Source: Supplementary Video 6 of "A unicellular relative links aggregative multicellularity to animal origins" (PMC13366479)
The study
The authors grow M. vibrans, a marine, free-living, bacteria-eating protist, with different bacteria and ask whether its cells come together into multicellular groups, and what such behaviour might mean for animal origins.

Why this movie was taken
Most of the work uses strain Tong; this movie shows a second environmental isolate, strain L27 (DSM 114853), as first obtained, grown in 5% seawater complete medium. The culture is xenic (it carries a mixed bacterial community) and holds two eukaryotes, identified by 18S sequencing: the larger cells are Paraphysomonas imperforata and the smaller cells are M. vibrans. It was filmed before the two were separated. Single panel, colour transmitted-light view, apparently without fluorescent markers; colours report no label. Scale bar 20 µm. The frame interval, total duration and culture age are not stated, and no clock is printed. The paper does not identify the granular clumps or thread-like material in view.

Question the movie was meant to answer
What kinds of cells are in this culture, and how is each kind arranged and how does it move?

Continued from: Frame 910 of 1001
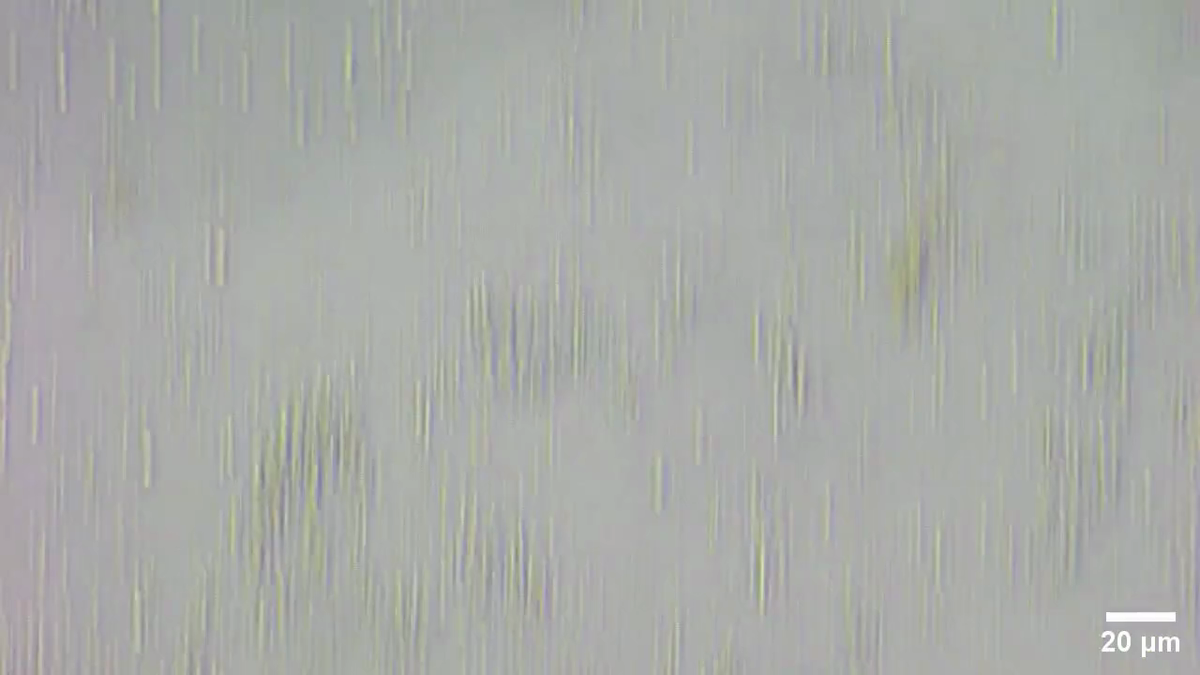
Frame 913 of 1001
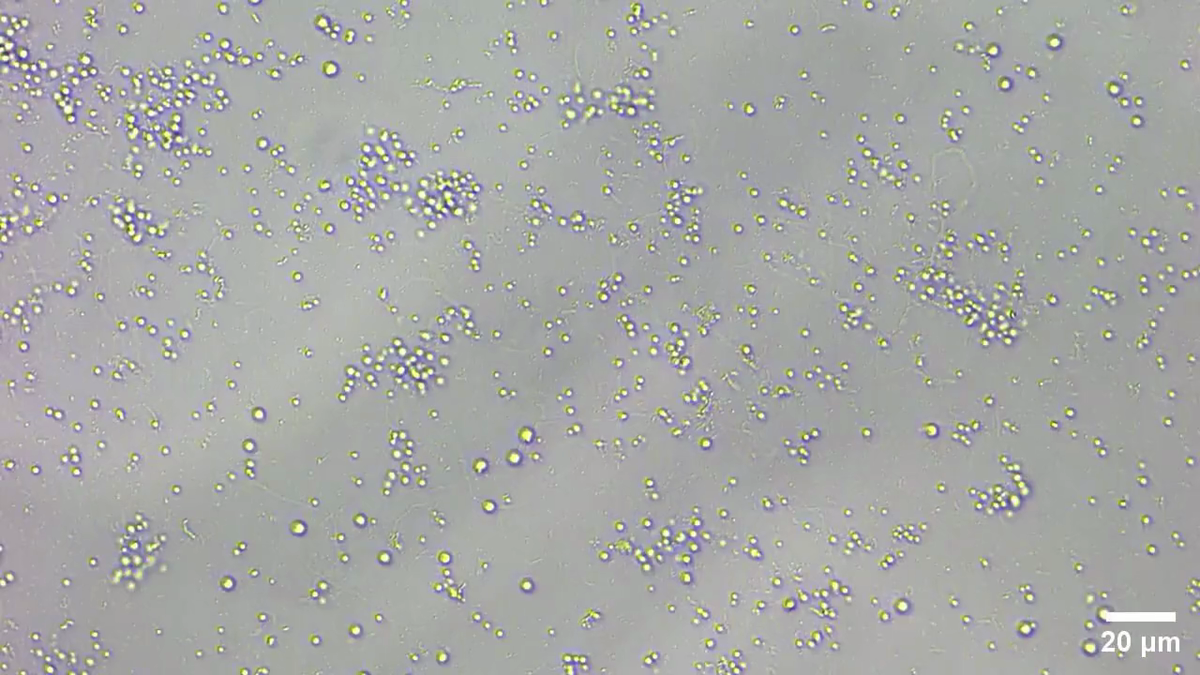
The small, probable *M. vibrans* cells form many modest groups on this newly reached ground, rather than one dominant mass. Neither species visibly rearranges in the two sharp frames, which are too close together to test slow joining or leaving. Most groups hold roughly fifteen to fifty small cells, and pale, blurred cells in several again suggest stacking. Two compact groups lie only a few micrometres apart, so they could be merging, splitting or growing side by side from separate founders; nothing here shows which.

Many small cells also lie singly, in pairs or in loose strings, while the larger, probable *Paraphysomonas* cells remain mostly solitary, with a few close neighbours. Granular clumps near the middle have only scattered small cells around them, so clumps still do not set group size. A fine thread curls into a loop about 10 µm wide beside an elongated group, yet almost no cells line it, again more like an incidental filament or matrix strand than a scaffold.

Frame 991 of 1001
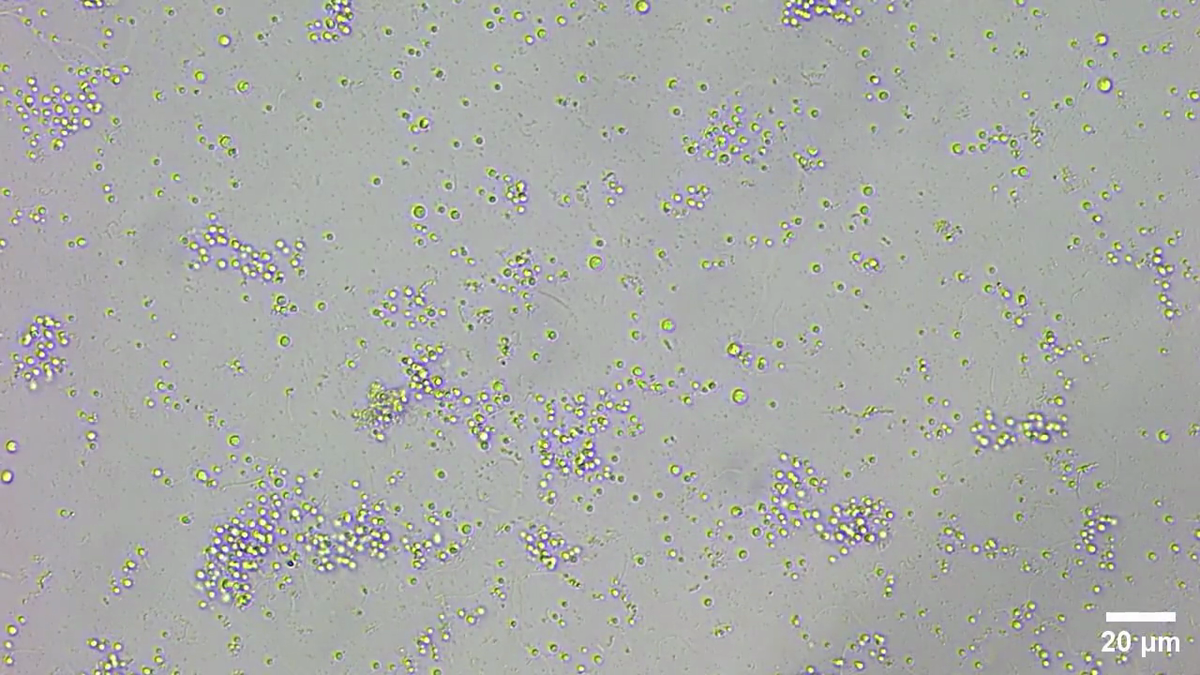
Both species stay settled, and the two compact groups of small, probable *M. vibrans* cells that lay a few micrometres apart keep their gap. They reappear with their neighbours in the same layout after the field moves about 150 µm, so any merging, splitting or growth is too slow to show here.

The newly visible ground holds a lobed mass of roughly a hundred or more small cells, over 50 µm long, with no large granular clump at its core. A clump about 15 µm across does abut another group, again a local association rather than a requirement. As focus shifts between frames 965 and 991, many isolated cells change from dark to bright and partly back while most cells in the mass stay bright, as expected of heaping.

The larger, probable *Paraphysomonas* cells remain mostly solitary and stay in place. Overall, the movie supports stable, bottom-bound heaps of small cells, best explained by adhesion or retained daughters, but shows no group forming. The larger cells are the active ones: many rocked where they sat, and a few swam, settled or left their places. Neither stalks nor flagella were resolved.

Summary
Two bacteria-eating protists share the bottom of this culture but arrange and move themselves differently. The small cells, probably *M. vibrans*, gather in groups of a few to over two hundred, with many others single or paired (frames 1, 235, 991). The larger cells, probably *Paraphysomonas*, stay mostly solitary, even where dense (frames 493–535). Grouped small cells hold still to within about 0.05 µm, while isolated larger cells rock in place by about 0.1–0.26 µm (frames 3–13, 485–515, 815–823), as stalk-anchored feeders might. A few bodies swim: sightings at frames 125–131, 155–237, 265–289, 453–459, 509–521, 531–541 and 689–705 typically cover about 7–8 µm every two frames. One circled, settled beside a resting larger cell and left again (frames 155–237), and one resting larger cell lifted off (frames 777–805). No cell visibly joined or left a group. The elongated group returned unchanged after the view moved away and back (by frame 580). A focal sweep down from the water shows that many groups are low heaps (frames 737–761), and none came into focus higher up (frames 685–706). Adhesion or retained daughters best explain the heaps, but no division, gathering or group formation was seen. The changes of scene come from the moving field.

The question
Largely answered for arrangement, partly for movement. Frames 1, 235, 493 and 991 show two overlapping size classes: small cells, about 2–3 µm, in compact, elongated, looped or loose groups as well as singly, and larger cells, about 3.5–5 µm, mostly apart. Species names rest on size and the authors' 18S result, so intermediate cells and the few larger-looking cells within groups remain uncertain. The larger cells rock while attached, and some swim, settle and detach; other *Paraphysomonas* also swim freely and anchor by a stalk to feed (PMC4238902). No small cell showed visible vibration beyond the measuring limit in the steadiest stretches, although very fine or fast trembling could be missed. Flagella, stalks and microvilli were never resolved, and the frame interval is unknown. If the swimmers move at ordinary protist speeds, the whole movie probably lasts only about a minute, so the absence of joining says little about slow grouping. In the authors' time-lapse of xenic L27 (Supplementary Video 7), few clusters are visible at 0 h and many by 8 h.

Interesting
First, the two species sort on shared ground: larger cells rarely sit inside small-cell groups (frames 235, 493), and a swimmer that touched a group's edge left without joining (frames 265–289). Selective adhesion among *M. vibrans*, or clonal growth, could do this. I am fairly confident of the pattern, not the cause. Mixing differently labelled *M. vibrans* cells with *Paraphysomonas* and following them by time-lapse would separate aggregation from retained daughters.

Second, granular clumps vary in company, from nearly bare (frame 235) to bordered by a group (frames 1, 991), and one larger cell travelled onto one (frames 277–319). Their bacteria might differ in palatability or in promoting grouping; age or chance settling could also explain it. My confidence is low. Clumps could be picked for sequencing and their bacteria offered singly to clean *M. vibrans*.

Third, larger cells rock where they sit and small grouped cells do not (frames 485–515). Stalk tethering with beating flagella would explain the rocking, and adhesion the stillness. I am confident of the difference, not the mechanism. High-speed phase-contrast imaging of single cells could show stalks, flagella and any fine vibration of *M. vibrans*.

